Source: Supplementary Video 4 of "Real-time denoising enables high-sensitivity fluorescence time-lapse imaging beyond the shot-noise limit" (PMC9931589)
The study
The authors develop DeepCAD-RT, a self-supervised deep-learning method for removing photon shot noise from fluorescence time-lapse recordings, and test it on several animals and fluorescent indicators.

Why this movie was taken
It is the test on large neuronal populations spanning several brain regions. Live larval zebrafish (Tg(HuC:GCaMP6s), 4-6 days after fertilization) carry a nuclear-localized, pan-neuronal calcium sensor, brighter when calcium rises. Larvae were held dorsal side up in agarose, without anaesthesia or paralysis; activity was spontaneous. Single-plane two-photon imaging, acquired at 30 Hz. After a title card, three panels show the same field: left, raw low-signal data; middle, the raw data processed by DeepCAD-RT; right, a simultaneous recording with about tenfold more photons, used as reference. Display runs from green to yellow-white, apparently with brightness. Scale bar 50 µm; clock in seconds at lower right. Playback speed is not stated, and other layouts may appear between the frames checked.

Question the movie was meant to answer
How do individual cells and their calcium signals over time compare between the raw, processed and tenfold-photon views?

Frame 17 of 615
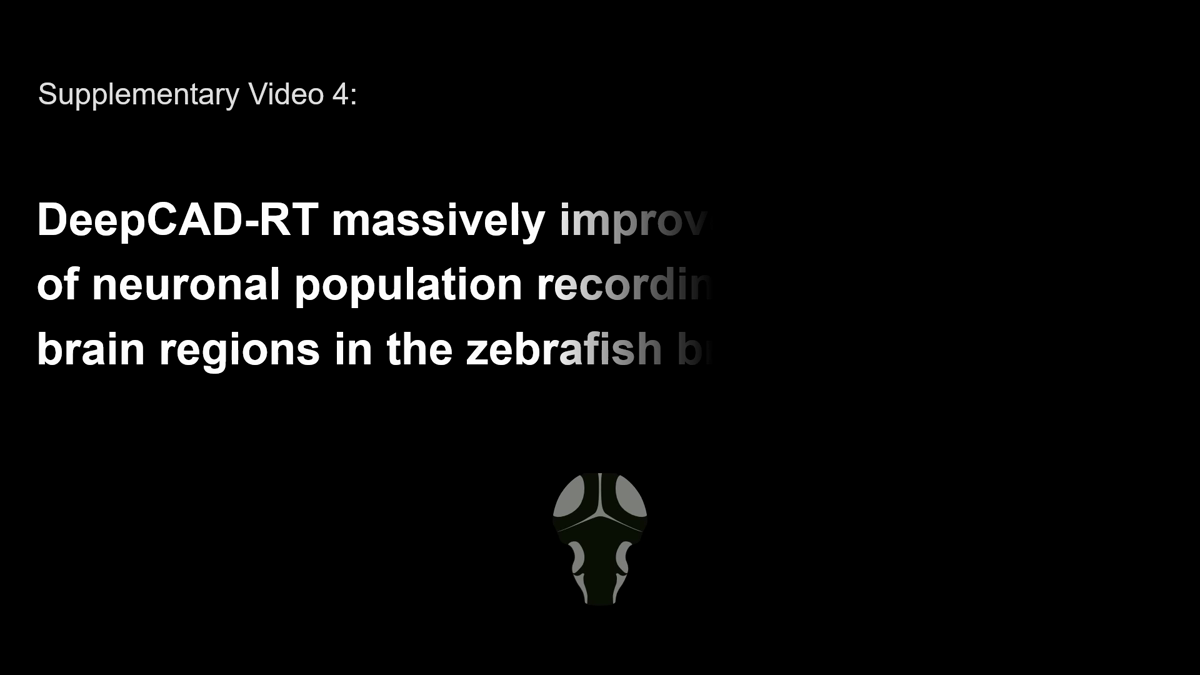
The living system here is the brain of a zebrafish larva a few days old, in which nearly every differentiated neuron expresses GCaMP6s from the HuC promoter. When such a neuron fires, voltage-gated channels admit calcium, some of which spreads into the nucleus, binds the sensor's calmodulin domain and makes it fluoresce more strongly. Because the sensor is confined to nuclei, each neuron should read out as a compact spot, with little signal from the neuropil of axons and dendrites between cell bodies. In other work, nuclear GCaMP6s decays over about 3.5-4.1 s (PMC8154985), so it reports bouts of firing rather than single spikes.

The larva is awake and unparalysed, so its circuits are running without imposed stimuli, and any activity may include bursts tied to attempted swimming. The experiment asks whether individual neurons and their calcium transients, buried in photon shot noise at low signal, can be recovered by denoising and matched to a simultaneous recording with about tenfold more photons.

No neural state can be read yet: the title and a schematic of the fish's head or brain are still fading in, so the surrounding darkness says nothing about silent neurons.

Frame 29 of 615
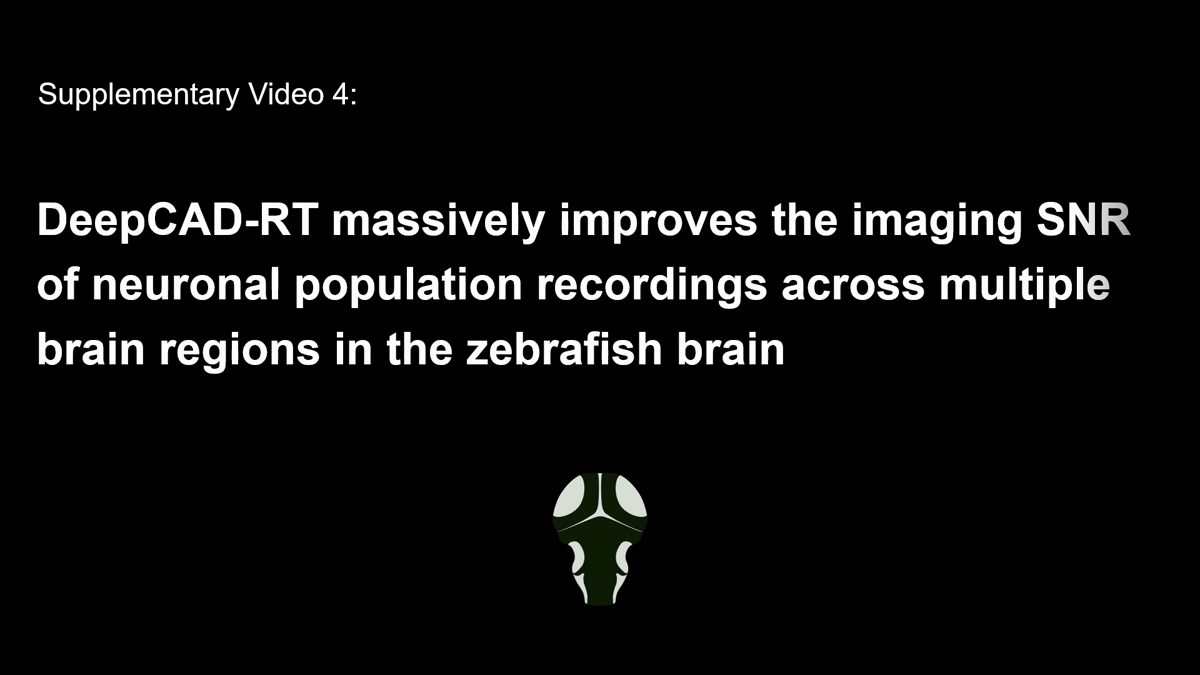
No neurons have been shown yet, so the brain's activity over this interval remains unknown. Only the title and the fish drawing are still completing their fade-in, and the drawing's brightening is not a calcium signal.

The title says the recording spans multiple brain regions, which matters because those populations differ. In other work on larval zebrafish, periventricular neurons of the optic tectum are small and tightly packed, and tectal assemblies fire together spontaneously as compact groups even without retinal input (PMC6021757). Many hindbrain neurons instead follow swimming or eye movements. A single plane across such regions would probably hold cells with different resting brightness, spacing and firing rhythm. Recovering their signals therefore means keeping neighbouring nuclei distinct and preserving each cell's own time course, rather than averaging them into one shared glow. Which regions lie in this plane cannot be told from the card.

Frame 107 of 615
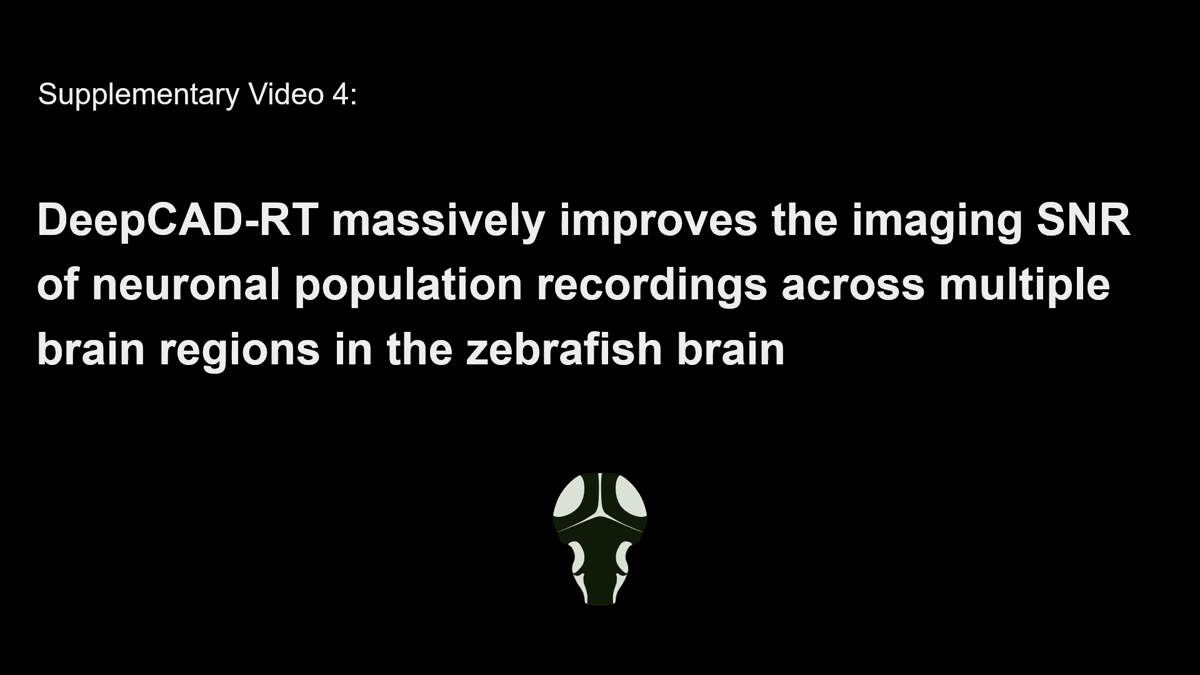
The neurons are still unseen, so nothing can be said about the larva's brain activity in this interval. The title card stays up and dims slightly by the end, probably starting to fade out, which is not a fall in calcium.

What should make the neurons' signals recoverable is a difference in timescale. Calcium must enter the nucleus and later be cleared, and GCaMP6s releases it slowly, so a nucleus should change little over the 33 ms between frames at 30 Hz. Photon shot noise, by contrast, is independent from frame to frame. A true transient should therefore persist in the same nucleus over many consecutive frames and appear in the tenfold-photon reference, while noise should flicker without such continuity. The sharp onset of a response is where smoothing over time could most easily distort a neuron's signal.

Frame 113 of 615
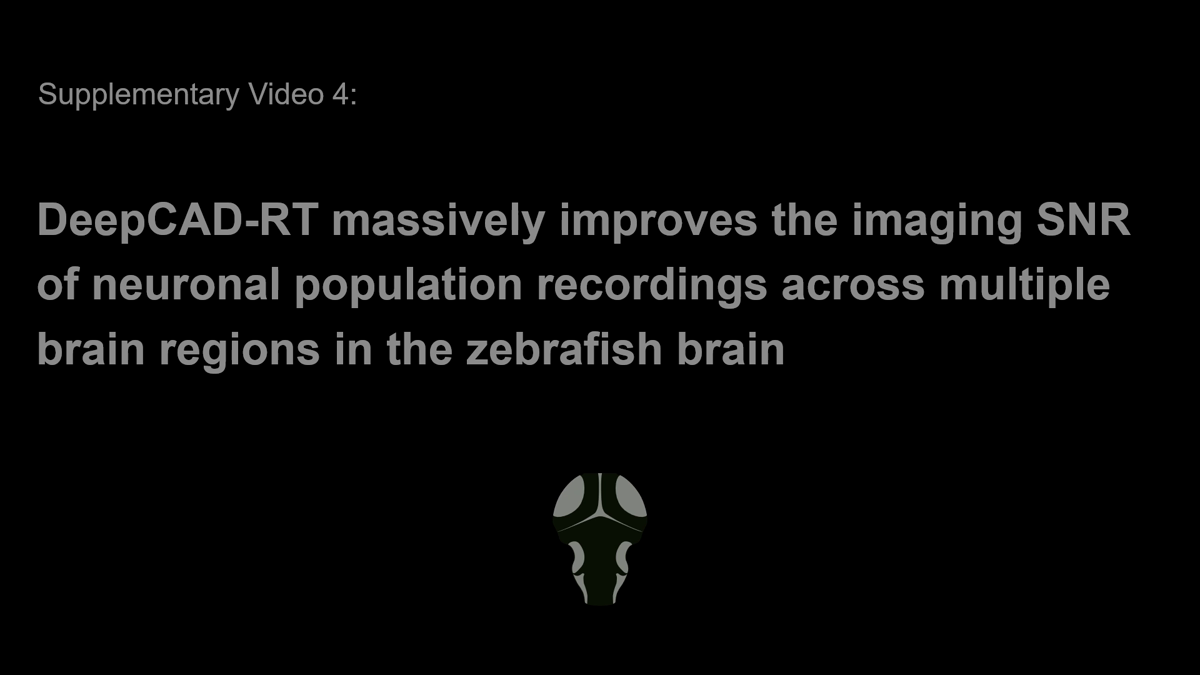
The larva's neurons are still out of view, so this interval adds nothing about their activity. The whole title card, lettering and fish drawing alike, dims evenly, which confirms the fade-out suspected in the last note and has no bearing on calcium.

When the neurons do appear, the raw and tenfold-photon views should show the same nuclei in the same calcium state, because they were recorded simultaneously. Spontaneous firing never repeats exactly, so a reference taken minutes later would capture different bursts and could not test individual transients. Here, a nucleus that brightens in the reference but not in the raw or processed view should point to lost signal rather than to a neuron behaving differently. The same holds for movement: a twitch by this unparalysed fish should shift its nuclei in all the views together.

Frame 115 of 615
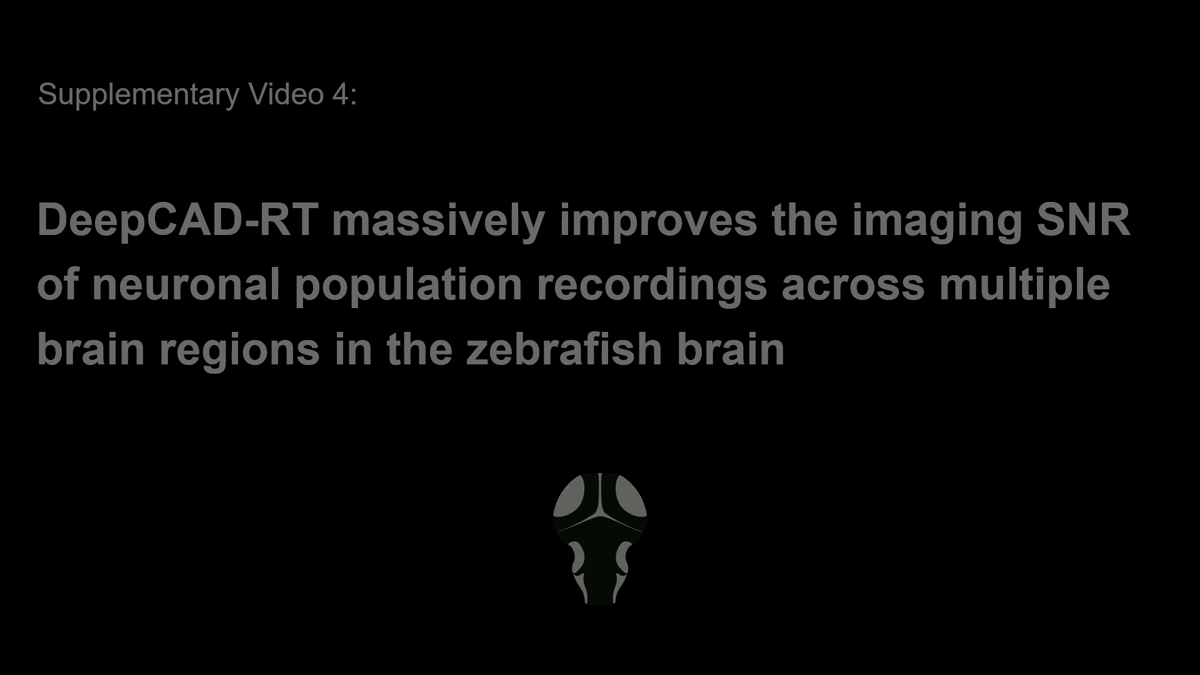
The larva's neurons remain unseen, so their activity over this interval is still unknown. The title card only continues its even fade, lettering and fish drawing together, which says nothing about calcium.

When the nuclei appear, a bright one should not be taken at once as a firing neuron. Its resting fluorescence depends on how much GCaMP6s the cell has made and how much calcium its nucleus holds at rest, and HuC-driven expression probably varies with cell type and maturity. Activity is better judged by each nucleus's rise above its own baseline. Dim nuclei should be the hardest test of the denoising: they yield few photons, so shot noise is large relative to their signal, and a real but modest calcium rise could be hidden in the raw view.

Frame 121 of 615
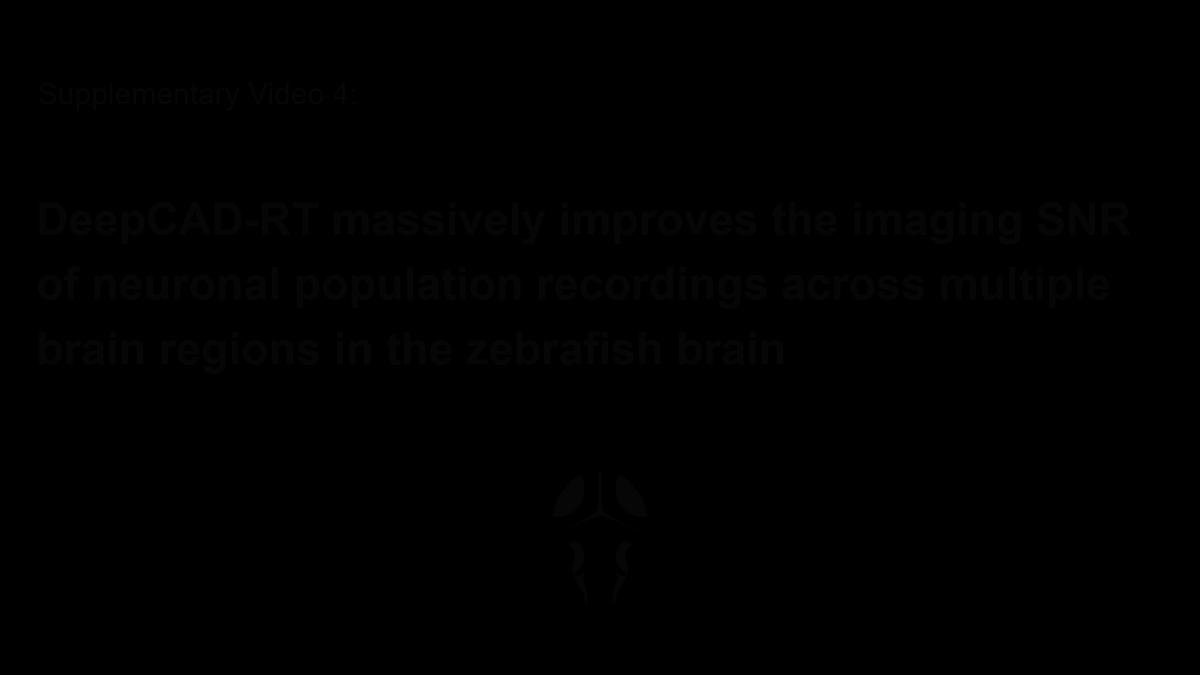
The larva's neurons are still out of view, and the title card has now faded almost to black, so this interval shows nothing of their activity. The darkness is an editing transition, not a silent brain.

One caution for when the nuclei appear is that the recording is a single optical plane in an unparalysed fish. If the larva strains against the agarose, its brain may shift in depth, carrying some nuclei out of focus and others in. Those cells would change brightness with no change in calcium, and because the views were recorded simultaneously, the false signal would appear in the tenfold-photon reference too. Agreement between views would therefore show that fluorescence was recovered faithfully, but not by itself that a neuron fired. A calcium transient should rise in a nucleus that stays in place, then decay over seconds, while movement should alter many neighbours abruptly and together.

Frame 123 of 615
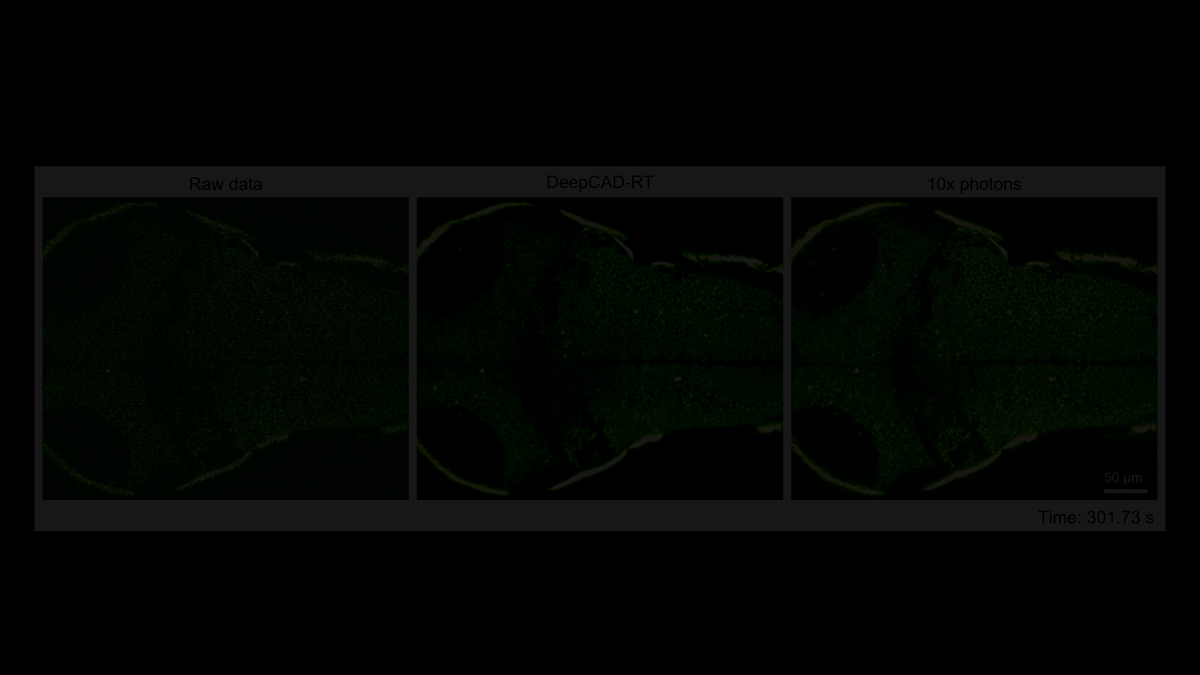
The larva's brain is now in view, and its anatomy shows where the neurons keep their nuclei. Dense nuclei probably fill the cell-body layers of the optic tectum in front and the hindbrain behind, with a dark seam along the midline and a curved, nucleus-poor band probably marking the midbrain-hindbrain boundary. The two large dark ovals are probably tectal neuropil, where retinal axons meet tectal dendrites. They look empty because the sensor stays in nuclei, and the few isolated spots there may be superficial interneurons. The bright outer rim is probably skin, not neurons.

A few bright nuclei, including one near the midline in each region, recur in all three views, although shot noise hides most individual cells in the raw data. DeepCAD-RT separates many nuclei, but leaves dim tissue behind the boundary darker than the reference does; display contrast could contribute.

The clock reads 301.73 s and the panels are still fading in, so no calcium change can yet be read.

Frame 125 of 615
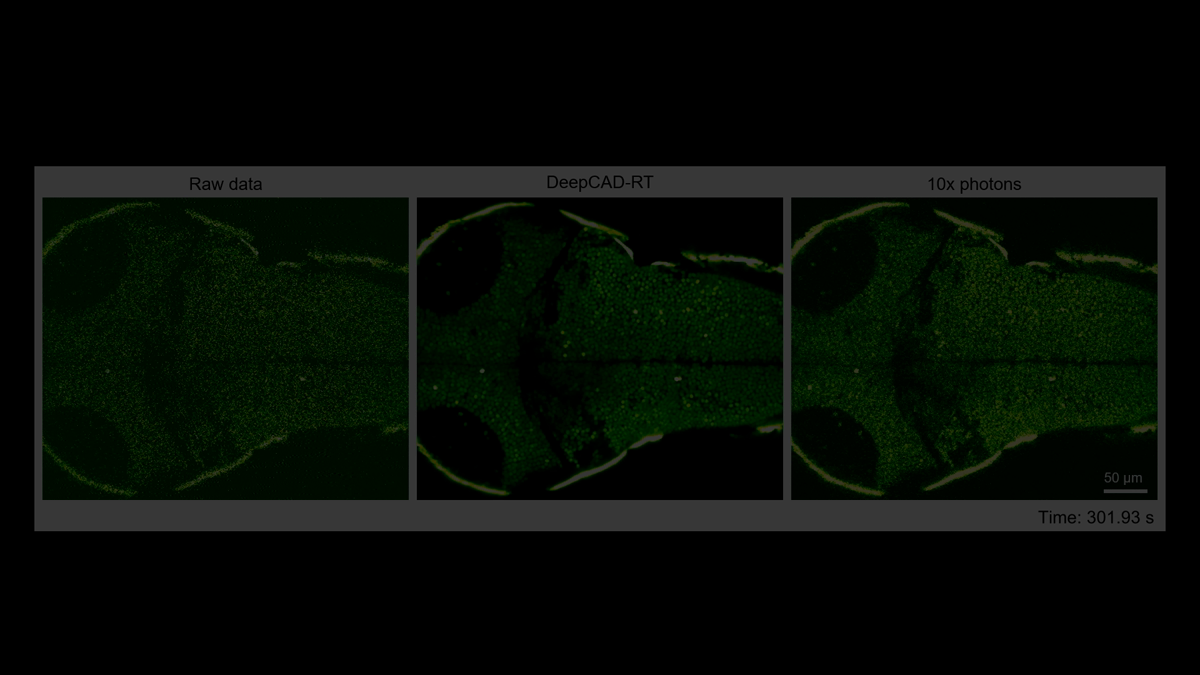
The neurons show no resolvable calcium change over this interval. The clock advances only 0.20 s, about six acquired frames, which is short for a nuclear GCaMP6s response, and the overall brightening is still the fade-in. The same bright nuclei stay in place in the tenfold-photon reference and DeepCAD-RT views, two near the midline in front of the boundary and one in the hindbrain, so the fish did not visibly move. Their brightness could be high resting sensor or calcium still decaying from earlier firing.

The dim, patchy tissue just behind the boundary is probably cerebellum, where nuclei would be interrupted by neuropil. It is more extensive on one side of the midline, in the reference as well as after processing, so the asymmetry is in the sampled tissue. The head is probably slightly rolled, making the plane cut the two sides at different depths, so left-right differences should not be read as differences in activity.

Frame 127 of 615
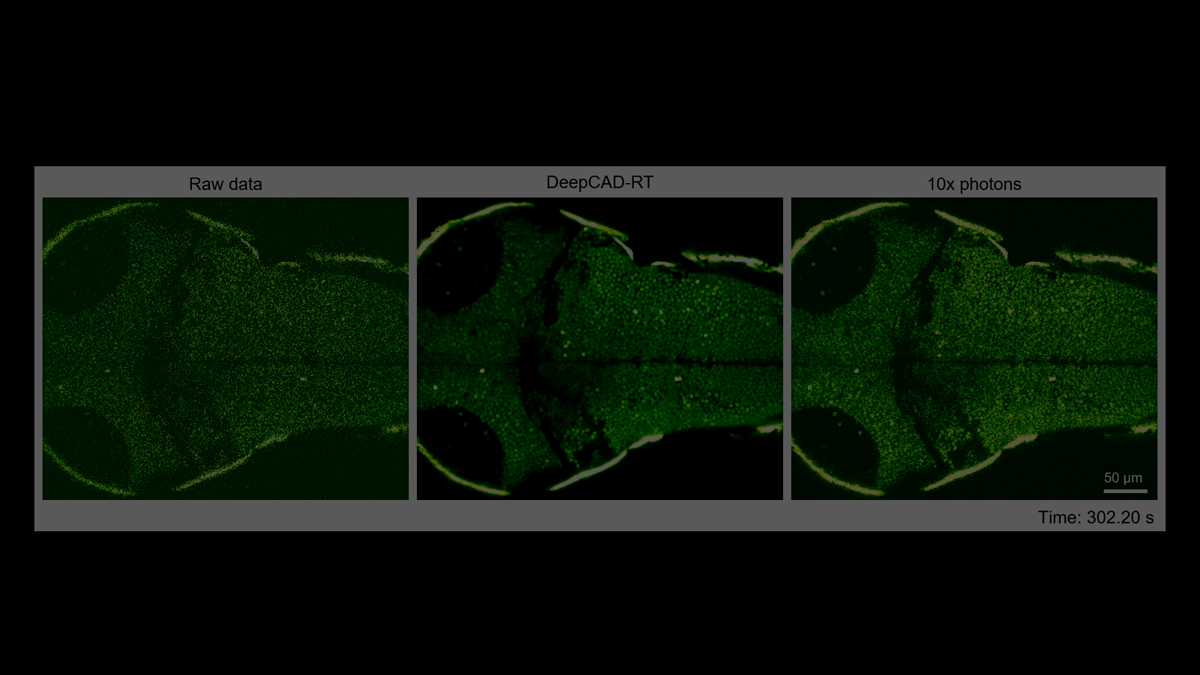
Two neighbouring neurons near the lateral edge of the hindbrain have probably begun to fire. The clock advances 0.27 s, about eight acquired frames, and tissue, skin and panel borders all brighten with the fade-in. Scaled to the borders, however, one nucleus gains about a third and the other at least half in both the DeepCAD-RT and tenfold-photon views. The conspicuous nuclei near the midline stay level on the same scale and keep their places, as do the isolated cells in the tectal neuropil, so neither the fade-in nor movement explains the rise. Calcium entering both nuclei during a strong burst would fit this speed, and the joint onset suggests shared input or coupling.

The hindbrain's cell packing is now easier to read. In the reference and processed views its nuclei form a speckled mosaic with dark gaps, probably the thin cytoplasm and processes between neighbouring cells, from which the sensor is excluded. Nuclei in the tectal cell layer are dimmer but similarly spaced, a little under 5 µm apart. The brightest hindbrain nucleus is elongated in both views and could be two touching nuclei. In the raw view, shot noise breaks up most of this mosaic.

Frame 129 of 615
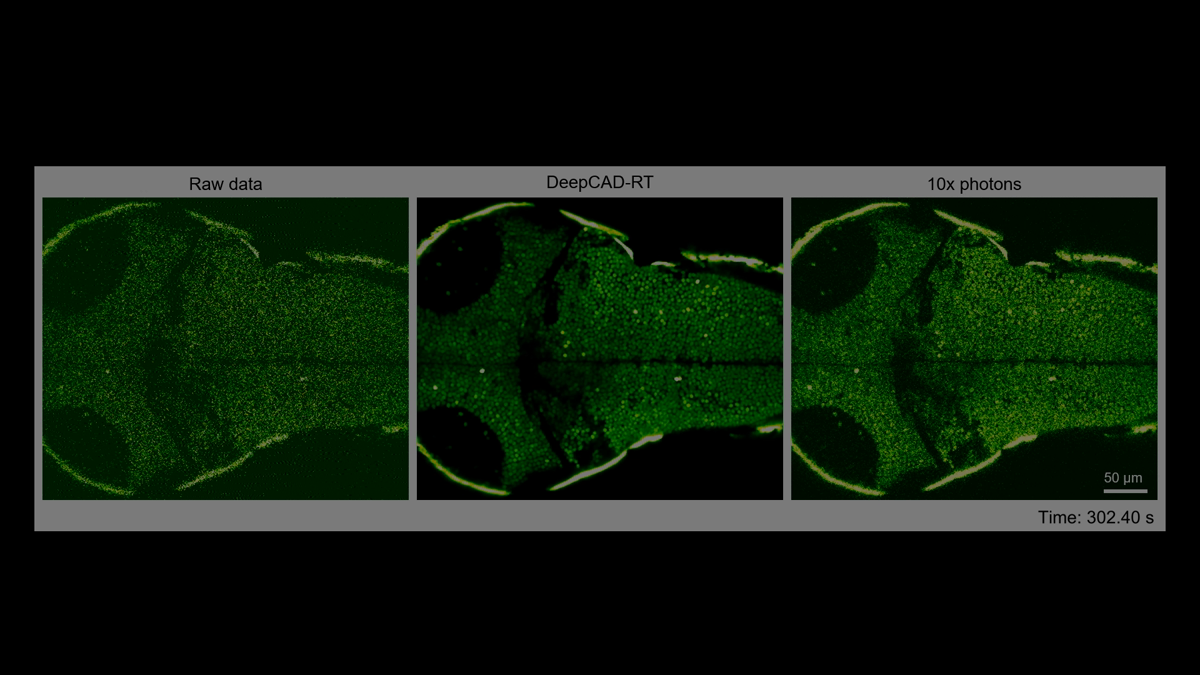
The lateral hindbrain pair keeps rising, so its burst is probably continuing. Over the 0.20 s that pass, the nucleus nearer the midline gains roughly a fifth beyond the shared fade-in, in both the processed and tenfold-photon views, while its more lateral neighbour gains only a little and appears to be nearing a plateau. The conspicuous nuclei near the midline and the isolated cells in the tectal neuropil hold their places, so the brain has not visibly moved.

The elongated hindbrain nucleus looks fainter in the raw view than before, yet stays bright in the reference and after DeepCAD-RT. Photon shot noise is the likeliest cause, because nuclear GCaMP6s should not lose its calcium signal this quickly and a real fall would appear in all views.

The reference is not noise-free either: tenfold photons improve signal-to-noise only about threefold, so some of its fine grain is probably residual noise. Cells are better judged from spots that persist.

